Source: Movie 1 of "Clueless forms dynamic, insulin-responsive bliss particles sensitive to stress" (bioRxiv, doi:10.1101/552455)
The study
The authors examine Clueless (Clu), a Drosophila ribonucleoprotein needed for normal mitochondrial function. Earlier work on fixed tissue described Clu in large cytoplasmic particles in female germ cells. Here they use live imaging of ovarian follicles, among other methods, to study how Clu behaves in the cell.

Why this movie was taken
It is part of the basic description of Clu in living germ cells, with no drug or other addition during filming mentioned. The follicle was dissected from a clueless CA06604 female, a GFP trap line that expresses GFP-tagged Clu, and kept in culture medium. The female's diet and whether the medium contained insulin are not stated for this movie. Single greyscale panel: white is Clu::GFP. Spinning disk microscope, 60x, room temperature. The caption says one frame per second for 200 s; the printed clock (min:s) runs from 00:00 to 03:30 over 201 frames. Scale bar 40 µm.

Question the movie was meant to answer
How is Clu distributed in living germ cells, and what, if anything, changes in its position or appearance over a few minutes?

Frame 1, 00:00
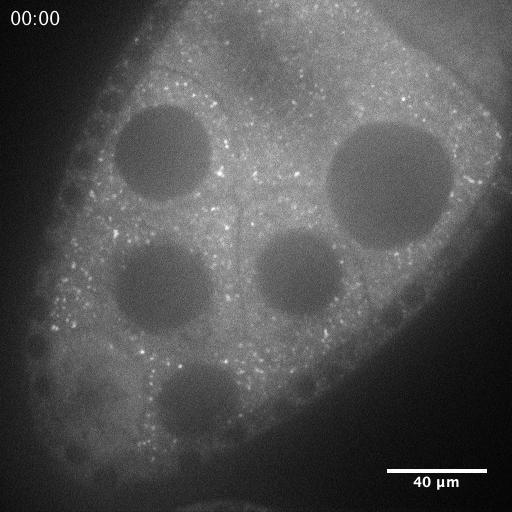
These are nurse cells of a Drosophila follicle, the polyploid germ cells that make RNA, protein and organelles and pass them through ring canals to the oocyte, enclosed by a somatic follicle-cell layer. Clu is a ribonucleoprotein; other work links it to ribosomes, mRNAs for mitochondrial proteins and the mitochondrial surface, with germ-cell particles lying next to mitochondria (PMC4823986), so its position may bear on where mitochondrial proteins are made. Only Clu::GFP is labelled here, so mitochondria, microtubules and RNA stay unseen. Filming without a stated perturbation asks whether Clu particles are static deposits or bodies that move, meet, or exchange protein with the cytosol.

At the start, nurse cells hold Clu in two pools: a diffuse haze filling the cytoplasm, and many bright particles, up to about 1–2 µm across, embedded in it. The nuclei, roughly 35–50 µm wide as expected from endoreplication, are about a third dimmer than the haze and particle-free; out-of-focus cytoplasm probably supplies part of their glow, so Clu looks chiefly cytoplasmic. Particles lie around nuclei and throughout the cytoplasm, except in the cell at the narrow end, whose nucleus is out of focus. Some form doublets or irregular clumps, which could be touching, fusing, or merely overlapping. Follicle cells, marked by small dark nuclei along the edge, show fainter Clu and few clear particles. The dimmer, particle-free cytoplasm beyond the upper-right cell is probably the oocyte, where other work finds less Clu (PMC12136168). Motion cannot yet be judged.

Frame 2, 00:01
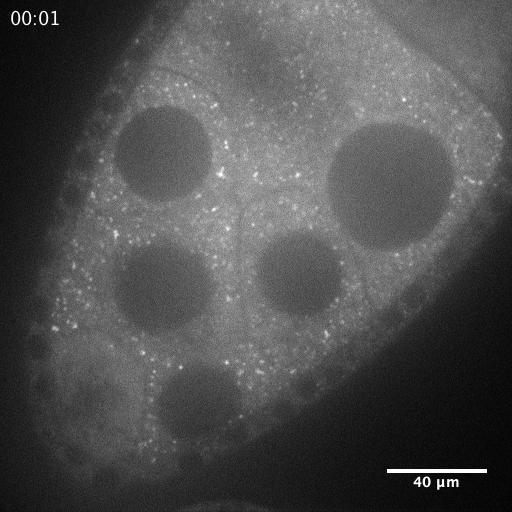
Over this first second the nurse cells hold most of their large Clu particles nearly in place. The doublet and the irregular clump beside one nucleus keep their spacing and outline, as do the brighter particles between the nuclei. The small displacement they share with the nuclei is the whole follicle shifting, not transport.

That is informative even at this short interval. A freely diffusing body about 1 µm wide would wander roughly a micrometre per second in water, and motor cargo often covers a similar distance, so most bright particles are probably held back by crowded cytoplasm, cytoskeleton or organelles, or are between runs. Among the fainter particles the pattern does change, for example in the cytoplasm between the upper nuclei. These could be small mobile particles or ones leaving the focal plane, and one step cannot separate the two.

The doublet's persistence makes a fleeting overlap less likely, but does not show contact or fusion. Clu remains in both haze and particles.

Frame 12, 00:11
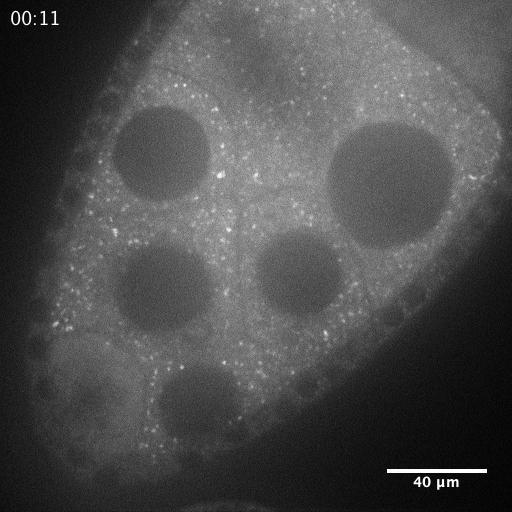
Over ten seconds, the nurse cells rearrange part of their Clu particle population while much of it stays put, so the particles are not one rigid deposit. Beside the upper-left nucleus, the doublet loosens and one member becomes faint, leaving one clear spot. Its partners were therefore probably neighbours rather than a fusing body, which weakens the earlier argument from their persistence. The irregular clump just below tightens into a more compact bright body; coalescence would do this, but so would rotation or one particle passing behind another.

Elsewhere, a bright particle in the cytoplasm between the two upper nuclei and another between the two left-hand nuclei are lost from view, while the pair above the upper-left nucleus persists. Movement out of the thin optical section is the simplest explanation, with disassembly possible. Such mixed behaviour would fit particles alternating between tethering and transport or cytoplasmic jostling, though no long directed run can be followed here. The diffuse pool and Clu-poor nuclei show no clear change.

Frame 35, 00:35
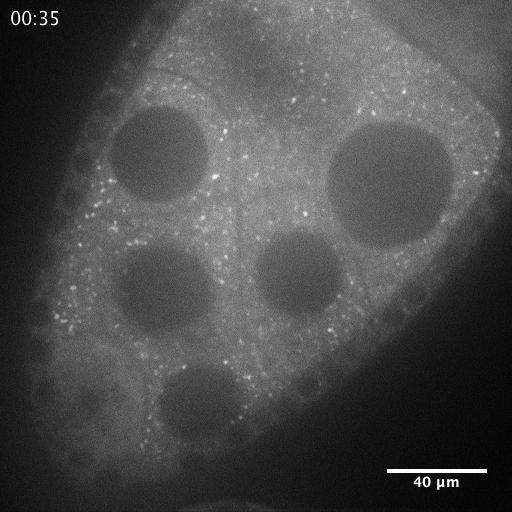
The nurse cells now show directed-looking Clu transport alongside local holding. Between the upper-left nucleus and its neighbouring cell, one bright particle travels down the nuclear flank in a steady curve, covering about 10 µm in 24 s. It creeps at first, then speeds to roughly 0.5 µm/s before slowing near another particle. Nearby particles do not share this path, so neither whole-follicle drift nor bulk streaming explains it easily. Motor transport is likely; the track is probably microtubules, though it is unlabelled and confined diffusion or local flow is not excluded.

The compact body beside the same nucleus persists and shifts only a micrometre or two, consistent with coalescence or stable clustering. By contrast, the bright cluster between the two left-hand nuclei loosens into dimmer spots by the end, so clustering appears reversible there, unless members left focus. The row above the lower-left nucleus stays, suggesting tethering or pausing. Diffuse Clu shows no clear change, giving no sign of wholesale particle assembly or dissolution.

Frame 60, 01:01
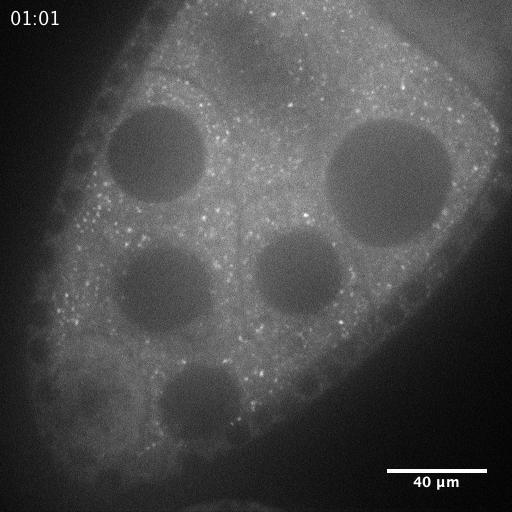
Over these 26 s the nurse cells keep redistributing Clu locally, and groupings that looked durable come apart. The compact body beside the upper-left nucleus stays bright and nearly in place until about 00:53, then dims and is only a faint spot by 01:01. This weakens the earlier reading of coalescence or stable clustering. Its particles may have dispersed or left the optical section; loss of Clu to the cytosol is possible, but no local rise in haze supports it.

The row above the lower-left nucleus, which I took as tethered, also opens into separate spots, so any hold was temporary. Yet single particles above the lower-right nucleus and near the upper border shift by no more than about 2 µm, showing that mobility differs between neighbours. Intermittent motor engagement in a crowded cytoplasm would explain this mixture, though active jostling could too. Particles remain abundant and nuclei Clu-poor, arguing for turnover of position rather than general dissolution.

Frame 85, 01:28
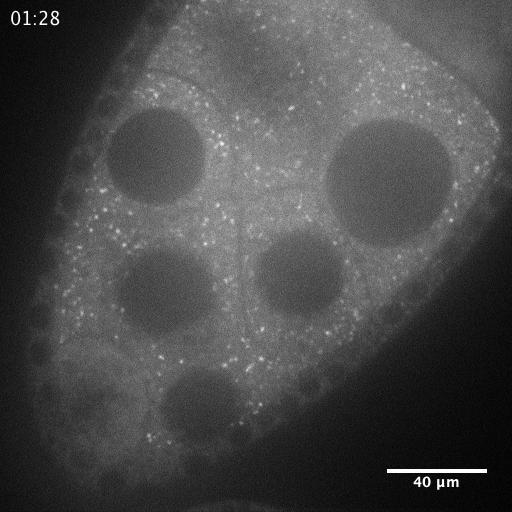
The nurse cells keep turning over Clu particle positions without changing the overall split between particles and cytosol. In the cytoplasm between the two left-hand nuclei, one bright particle waits for about 8 s, then covers about 4 µm toward the follicle edge between 01:09 and 01:20, near 0.4 µm/s, and nearly stops again. Others nearby take different paths or dim, which fits short, independent motor runs with pauses better than bulk flow, though jostling could add to it.

Holding also proves temporary. The single particle above the lower-right nucleus, nearly fixed earlier, fades from its spot between about 01:14 and the end, while one in the uppermost cell, between the two upper nuclei, moves less than 2 µm. Conversely, a small cluster comes into view beside the lowest nucleus, and particles gather both into a brighter patch capping the upper-left nucleus and into a tight group on its inner flank. Arrivals along with losses favour exchange between sites and through the optical section over net disassembly. Local assembly cannot be excluded, but the haze and Clu-poor nuclei show no clear change relative to each other.

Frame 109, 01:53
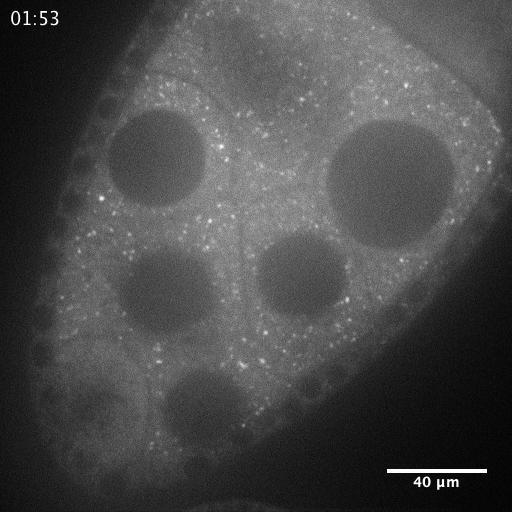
The nurse cells continue to gather and scatter Clu locally, with both outcomes visible side by side. Between the upper-left nucleus and the follicle edge, a faint, elongated pair condenses within about 10 s, by 01:38, into one compact spot, the brightest nearby, which then creeps 2–3 µm along the cell margin, near 0.1 µm/s. Merging of two particles would explain the rounding. However, the spot's total Clu signal also rises by about a third, which merging alone would not give, so rising into focus or recruiting Clu from the cytosol must also have contributed.

Meanwhile the particle that had stopped between the two left-hand nuclei sets off again at about 0.4 µm/s in a new direction, a second run after a pause. The cluster on the inner flank of the upper-left nucleus brightens, then thins to a few separate spots; the patch capping that nucleus spreads and dims, and the small cluster beside the lowest nucleus fades, so these gatherings were short-lived. Above the lowest nucleus, an elongated body about 4 µm long swings its orientation before shortening, probably neighbouring particles jostled or pulled along different tracks. One bright particle above the upper-right nucleus scarcely moves, so forces act locally. The haze shows no clear compensating rise, which argues against wholesale dissolution.

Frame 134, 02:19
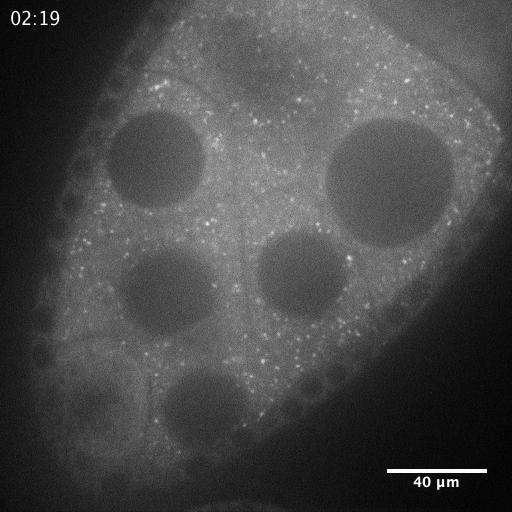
The nurse cells lose one Clu body while building another grouping, so bright Clu bodies come and go over tens of seconds. Between the upper-left nucleus and the follicle edge, the compact spot fades steadily, holding little more than half its peak signal by 02:06 and less than half by the end, while staying a single spot. It does not split into partners, so it neither confirms nor excludes merging; slow exit from the focal plane or loss of Clu to the cytosol would both fit.

Over the same period, particles capping that nucleus gather from about 02:01 into an irregular cluster, the brightest near it by the end. On the inner flank, the separate spots fade and a fuzzier group forms. Close above the upper-right nucleus, one particle creeps about 4 µm along the nuclear surface, while one between the two left-hand nuclei shifts less than 2 µm, probably because it is tethered or caged.

Independent transport with transient clustering fits best. The two lower nuclei sharpen slightly while the upper ones do not, however, so a small tilt or focal shift may contribute to some gains and losses. The diffuse pool shows no clear change, giving no sign of general disassembly.

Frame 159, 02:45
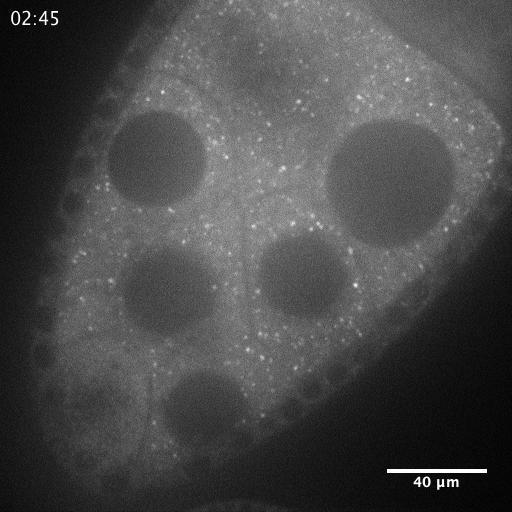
The nurse cells scatter the Clu cluster they had just gathered, so this grouping too lasted only tens of seconds. Capping the upper-left nucleus, the irregular cluster opens from about 02:23 into separate spots, leaving one clear particle and a faint neighbour by 02:45. Its members therefore had probably crowded together without lasting fusion. On the inner flank, the fuzzy group first resolves by 02:33 into a short oblique row of spots, then thins. Alignment along a shared cytoskeletal track is possible, but no track is labelled.

The particle between the two left-hand nuclei, which I took as tethered or caged, dims or leaves its spot after about 02:23, so any hold was brief. Another brightens by 02:33 above the lower-right nucleus and then barely moves. The long-lived particle above the upper-right nucleus moves less than 1 µm in this interval, but it is not anchored: since 00:00 it has crept 7–8 µm away from that nucleus, about 0.05 µm/s, while neighbours went other ways. Slow creep, pauses and independent runs therefore coexist, although exchange through the focal plane contributes unknown gains and losses. Diffuse Clu and the dim nuclei show no clear change.

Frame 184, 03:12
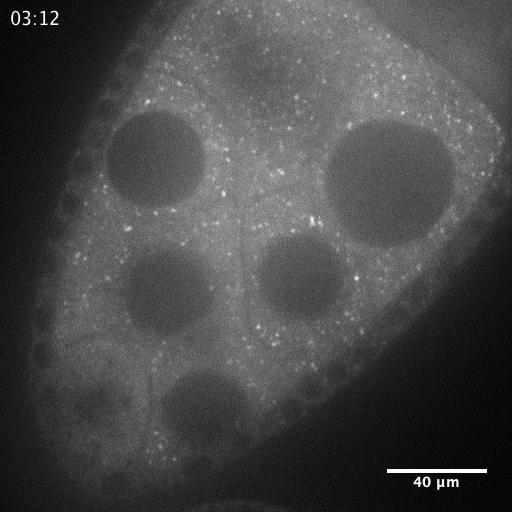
The nurse cells crowd Clu particles together above the lower-right nucleus into the brightest body in view, while other particles turn over individually. Four neighbouring particles are already visible there at about 02:49. One brightens by 02:54 and moves in on the particle nearest the nucleus, giving an elongated body a few micrometres long from about 02:58, and the other two close up into a second spot beside it by 03:12. Convergence is therefore seen here, although the group's total signal also rises, so particles coming into focus or recruiting Clu may add to it; fusion is not shown. The particle that had barely moved, several micrometres away, fades from view by about 02:56.

Two more particles become prominent by 02:58. The one between the two left-hand nuclei then hardly moves, while the one below the flank of the upper-left nucleus creeps about 3 µm in 14 s, near 0.2 µm/s. Above the upper-right nucleus, another travels about 6 µm along the nuclear surface, in the direction an earlier particle took, perhaps along a common track. At the upper-left nucleus's cap, the clear particle fades as its faint neighbour brightens in place. Such neighbour-to-neighbour differences again favour local transport and pausing over bulk flow. Diffuse Clu shows no clear change.

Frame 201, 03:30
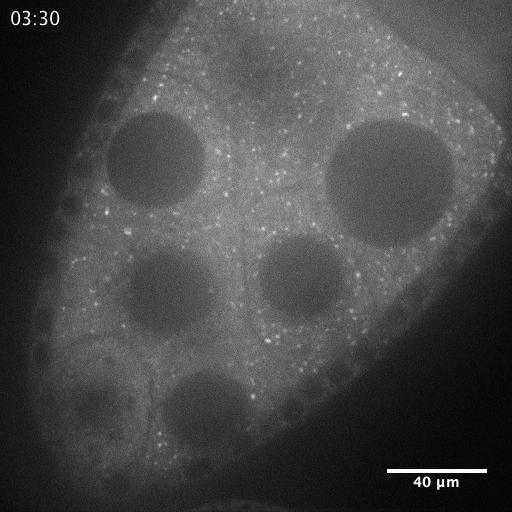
The nurse cells lose the brightest Clu body, ending the film still rearranging Clu. Above the lower-right nucleus, the elongated body stays bright until about 03:15, shortens by 03:18, and by 03:23 only two spots remain a few micrometres apart, one of them the neighbour that was already beside it. That neighbour then smears away and the other dims by the end. The body was probably a temporary crowd, but its Clu is lost from view more than seen to disperse, so exit from the focal plane or loss to the cytosol is as likely as break-up.

At the upper-left nucleus's cap, the brightened particle shifts about 3 µm and comes into line with other particles that barely move. The row continues across the dark border into the neighbouring cell, so no single microtubule could hold it and chance alignment is likely. The particle creeping below that nucleus's flank nearly stops and dims, fitting pauses between runs. The body between the two left-hand nuclei holds its place but broadens into two lobes.

Across the film, Clu stays cytoplasmic, in particles and haze, while particle positions and groupings change within seconds to tens of seconds. In a companion follicle of this study treated with colcemid, which destabilises microtubules, particles mostly hold their places and make no comparable runs, so the movement here probably depends on microtubules. Which motor acts, and whether particles exchange protein with the haze, is untested.

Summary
Drosophila nurse cells hold Clu in two cytoplasmic pools, a diffuse haze and bright particles, while the large nuclei stay about a third dimmer and particle-free. Other work links Clu to ribosomes, mRNAs for mitochondrial proteins and the mitochondrial surface (PMC4823986), so moving particles could carry or organise this machinery, though neither mitochondria nor RNA is labelled here.

Over 00:00–00:11 most bright particles held their places while a few left view. By 00:35 one had travelled about 10 µm along the upper-left nucleus, reaching roughly 0.5 µm/s, while neighbours did not follow; motor transport is the likeliest cause. From 01:01 to 03:30 particles gathered and parted repeatedly: a compact spot formed by 01:38 and had faded by about 02:27, a cluster capped the upper-left nucleus at 02:19 and opened by 02:45, and the brightest body, built by visible convergence from 02:58, was gone by 03:23. I read these as crowding more than lasting fusion. The haze fades by about a tenth, in step with the nuclei, as bleaching would do, so Clu does not visibly shift between haze and particles. Some losses were probably exits from focus.

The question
The movie answers partly. It clearly shows distribution: at 00:00, 01:28 and 03:30 Clu is in particles and haze throughout most nurse-cell cytoplasm, with dimmer, particle-free nuclei. It also shows that particles are dynamic, because positions and groupings change within seconds to tens of seconds, as in the run from 00:11 to 00:35 and the body built and lost between 02:58 and 03:23. Movement is mixed, with short runs, pauses, slow creep and local jostling. About 43 of some 760 particle paths include a straight run of more than 3.5 µm in about 10 s; none of about 180 do in the study's companion colcemid-treated follicle, whose particles mostly hold their places. Intact microtubules are therefore probably needed, as later work states (PMC12136168), though this compares one follicle with one.

It does not show which motor acts. Particles might ride tracks, or be carried locally by microtubules that dynein itself slides, as described in nurse cells (PMC8896832). Nor does it show whether particles fuse or dissolve, or exchange Clu with the haze. A single optical section cannot separate disassembly from leaving focus.

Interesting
1. The cytoplasm between the lower-left nucleus and the follicle edge falls from about 20 clear particles at 00:00 to about 8 at 03:30, while the upper-right cell stays particle-rich. This might be cell-specific disassembly, but a shift or tilt of the section is at least as likely, since the lower-left nucleus's profile narrows by about 7% while others widen slightly, and the nucleus in the narrow-end cell becomes clearer. Confidence in disassembly is low. Fast z-stacks counting particles per cell, with a second cytoplasmic marker, would test it.

2. The particle above the upper-right nucleus, which looked stationary within each interval, can be followed through the whole film and creeps about 10 µm, ending 9 µm or more farther from that nucleus, near 0.05 µm/s. Its neighbours move less or in other directions, and two others travel about 12–13 µm the same way along the nuclear surface. Slow creep therefore coexists with faster runs. I am confident of the paths, unsure of the cause. Continuous tracking alongside inert tracer beads, with and without dynein inhibition, would separate slow motor dragging from local flow.

3. The upper-left nucleus shifts by about 4 µm and the lower-left by about 2 µm in a different direction, while the upper-right nucleus moves about 1 µm. Cytoplasmic forces or follicle deformation could move nuclei and particles together. I am fairly sure of the shifts, unsure of their cause. Imaging labelled membranes, actin and nuclei in three dimensions would tell.

